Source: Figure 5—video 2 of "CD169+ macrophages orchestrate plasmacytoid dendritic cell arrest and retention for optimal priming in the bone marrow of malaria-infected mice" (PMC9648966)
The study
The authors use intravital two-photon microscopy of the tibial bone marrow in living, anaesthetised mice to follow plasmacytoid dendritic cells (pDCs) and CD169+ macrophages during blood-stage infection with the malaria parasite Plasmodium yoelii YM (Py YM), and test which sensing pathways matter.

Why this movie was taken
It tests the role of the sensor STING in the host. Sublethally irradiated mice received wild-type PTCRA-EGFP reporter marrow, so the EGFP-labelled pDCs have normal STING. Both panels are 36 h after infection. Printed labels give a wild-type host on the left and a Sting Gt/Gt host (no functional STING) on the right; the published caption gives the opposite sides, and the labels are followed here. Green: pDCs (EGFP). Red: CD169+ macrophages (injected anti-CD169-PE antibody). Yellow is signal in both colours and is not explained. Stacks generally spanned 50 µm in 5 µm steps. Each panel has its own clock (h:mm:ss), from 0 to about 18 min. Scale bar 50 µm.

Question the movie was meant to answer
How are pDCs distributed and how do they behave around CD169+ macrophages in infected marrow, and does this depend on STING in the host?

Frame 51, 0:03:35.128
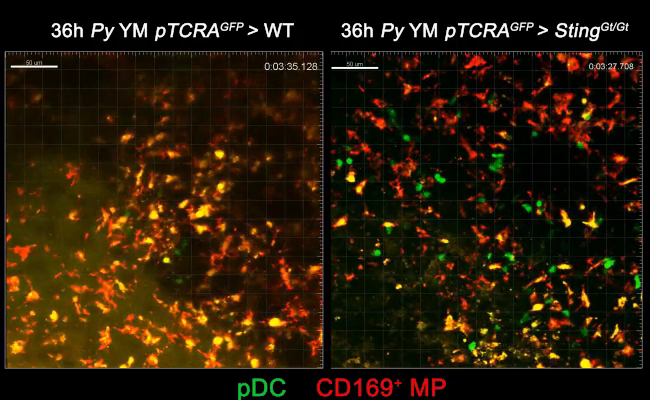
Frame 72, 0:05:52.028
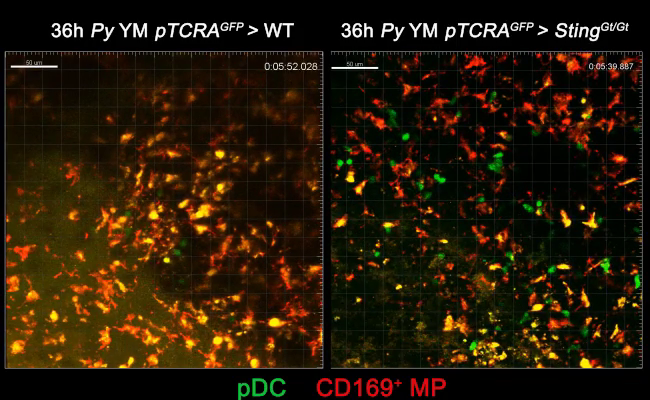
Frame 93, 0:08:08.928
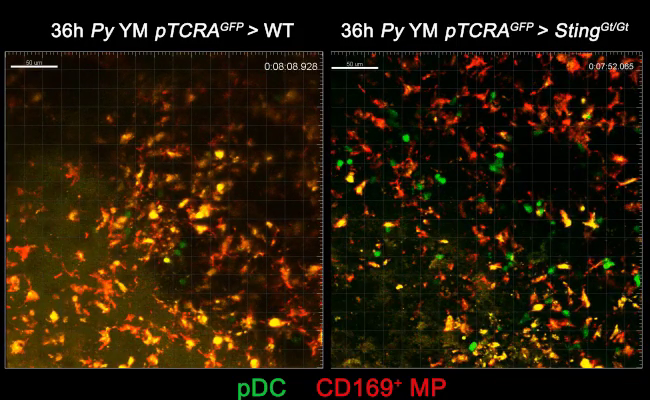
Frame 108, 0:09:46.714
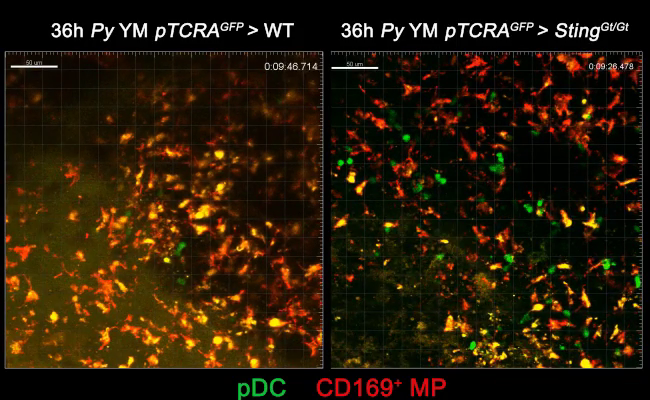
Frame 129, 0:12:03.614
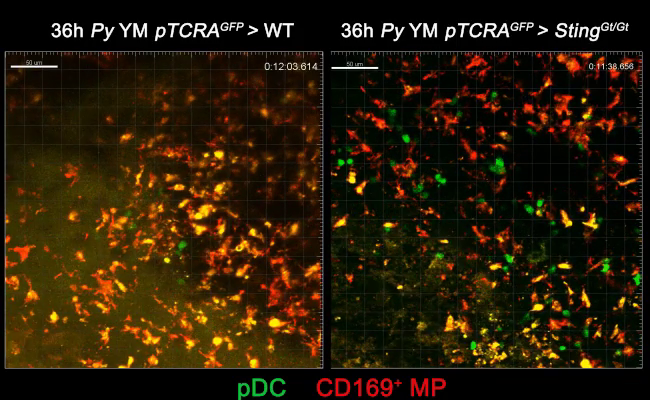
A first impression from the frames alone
One pDC crawls to a pDC cluster, stops on it for minutes, then slides down its side and packs in. Seen: among otherwise parked pDCs, one small EGFP cell stretches and covers about 9 µm at roughly 5 µm/min to reach the cluster. It stays on the cluster for more than 5 min, then lengthens and slides about 7 µm along its neighbours while nearby macrophages stay still. Inference: pDC clusters in infected marrow can grow by active recruitment and contact-guided crawling, not only by arrest in place. Approach, pause and packing suggest separate steps, such as attraction or chance encounter, then adhesion, then compaction. Published work outside this movie links integrin adhesion between pDCs to higher interferon output; nothing here shows that output. It is a single cell.

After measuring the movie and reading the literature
One immune cell crawls onto a small clump
In one infected mouse, one interferon-type immune cell crawled to a small clump of similar cells, paused about five minutes beside both the clump and a macrophage, then slid onto the clump and stayed; whether it was attracted, or even touched the clump in depth, is untested.

What cannot be tested comes first. The movie is a projection, so contact in depth is unknown; no replicate field of this genotype gave enough moving cells to test attraction; no adhesion block or interferon readout exists for this cell. Everything below concerns one cell in one movie.

The event itself is real. In the Sting Gt/Gt host panel one bright pDC stretches, covers about 9 µm at about 4 µm/min, stays about five minutes at the top of a small green patch, then elongates to about 17 µm, slides 7-9 µm and rounds up, remaining for the last six minutes. Drift and neighbouring macrophages do not explain it. A misplaced time point and a replayed opening were removed.

'Packing in' is not supported by measurement. The joint footprint is 152-181 px late in the pause and 156-178 px after the slide. The resident patch's left lobe dims before the slide, and the brightening at lower right may be the moving cell's own tip. An unchanged footprint does, however, count against complete overlap of cell and patch, as does the steady summed green signal. The cell fades in from another depth, so partial overlap remains open. The patch is perhaps one to three cells, not the wide groups that the authors outline.

Attraction is also unproven. During the approach and pause the cell lies 4.3-6.5 µm from macrophage signal, about the paper's contact limit. A second pDC about 50 µm away stretches and wanders along macrophages, suggesting that elongated crawling needs no pDC patch. That control is imperfect: it is slower, drifts slightly toward the patch and ends near a yellow-green object. The studied cell's slide leads away from the macrophage and onto the patch, which favours pDC contact.

None of five opened movies showed a clear repeat, but only two were inspected closely. Direction bias was absent in the Tlr7 chimera and strongly positive here on only five steps. Leave counts were discarded because the tracker missed the contact plainly visible here.

The paper reports confined motion and larger clusters without host STING and suggests that pDCs stay docked. Macrophage-associated clustering and integrin-dependent pDC-pDC clusters are known. What is left is the timing of one possible joining event. I favour a chance encounter in a shared niche (about 55%), with projection overlap (22%) and recruitment (15%) still open.

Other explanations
1) Active recruitment by the patch, about 15%. For: the path ends on the patch and the cell stays; the few usable steps in this panel point toward the nearest pDC (mean cosine 0.70, 5 steps, 3 mobile tracks). Against: 1 cell; the pause is equally near a macrophage; no bias in the Tlr7 chimera (-0.15, n=62 steps, CI -0.32 to 0.04), but another genotype, and steps were resampled as if independent.
2) Passing above or below the patch, overlap only in projection, about 22%. For: extended-focus display (similar movies' captions), 5 µm steps, entry from another depth, final position over the dim upper lobe. Against: footprint does not fall back toward 119-134 px and summed green is unchanged across the slide (about 15,000).
3) Drift, splice or contrast artefact, under 3%.
4) Protrusion or division of a resident cell, under 3%: the cell is separate before arrival.
Remainder: other causes.

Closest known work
Nearest opened: PMC9648966 (source): same movie; arrest, confined motion, larger clusters without host STING; no single join event described in the parts read. PMC5085251 (opened, passages): same infection and marrow; pDCs 'hop' between macrophages at rest, and in infection arrest, elongate and cluster with CD169+ macrophages. PMC5693993 (opened, passages): TLR7 activates CD11a/CD18, pDC-pDC clusters form and interferon is secreted near contacts; no joining kinetics in marrow in the passages read. Brewitz 2017 and Asselin-Paturel 2005: only as cited in the source, not opened. PMC11254756: title and opening only. Left as new: the timing of one approach, pause and slide onto a pDC patch in infected marrow.

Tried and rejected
1) Bias toward nearest pDC (mean cosine): 0.70 here (5 steps, too few), -0.15 Tlr7 chimera (62), -0.38 Tlr7 infected (11, CI -0.69 to -0.05), 0.18 uninfected WT (20); no test in the other panels. Not a fair test for this genotype.
2) Contact and leave counts: Tlr7 chimera 27 contacts, 22 approached, 24 'left'; Tlr7 infected 8, 6, 6; uninfected WT 5, 5, 4; this panel 7, 5, 5. Rejected as evidence: in this panel the longest dwell found was 1.3 min, so it missed the long contact seen by eye.
3) Mobile tracks of at least 10 µm: 3 of 61 here, 0 of 5 in the WT-host panel; a stricter tracker broke this cell's path into a 9.1 µm piece. Too few for any STING comparison.
4) Compaction from footprint: no change across the slide.

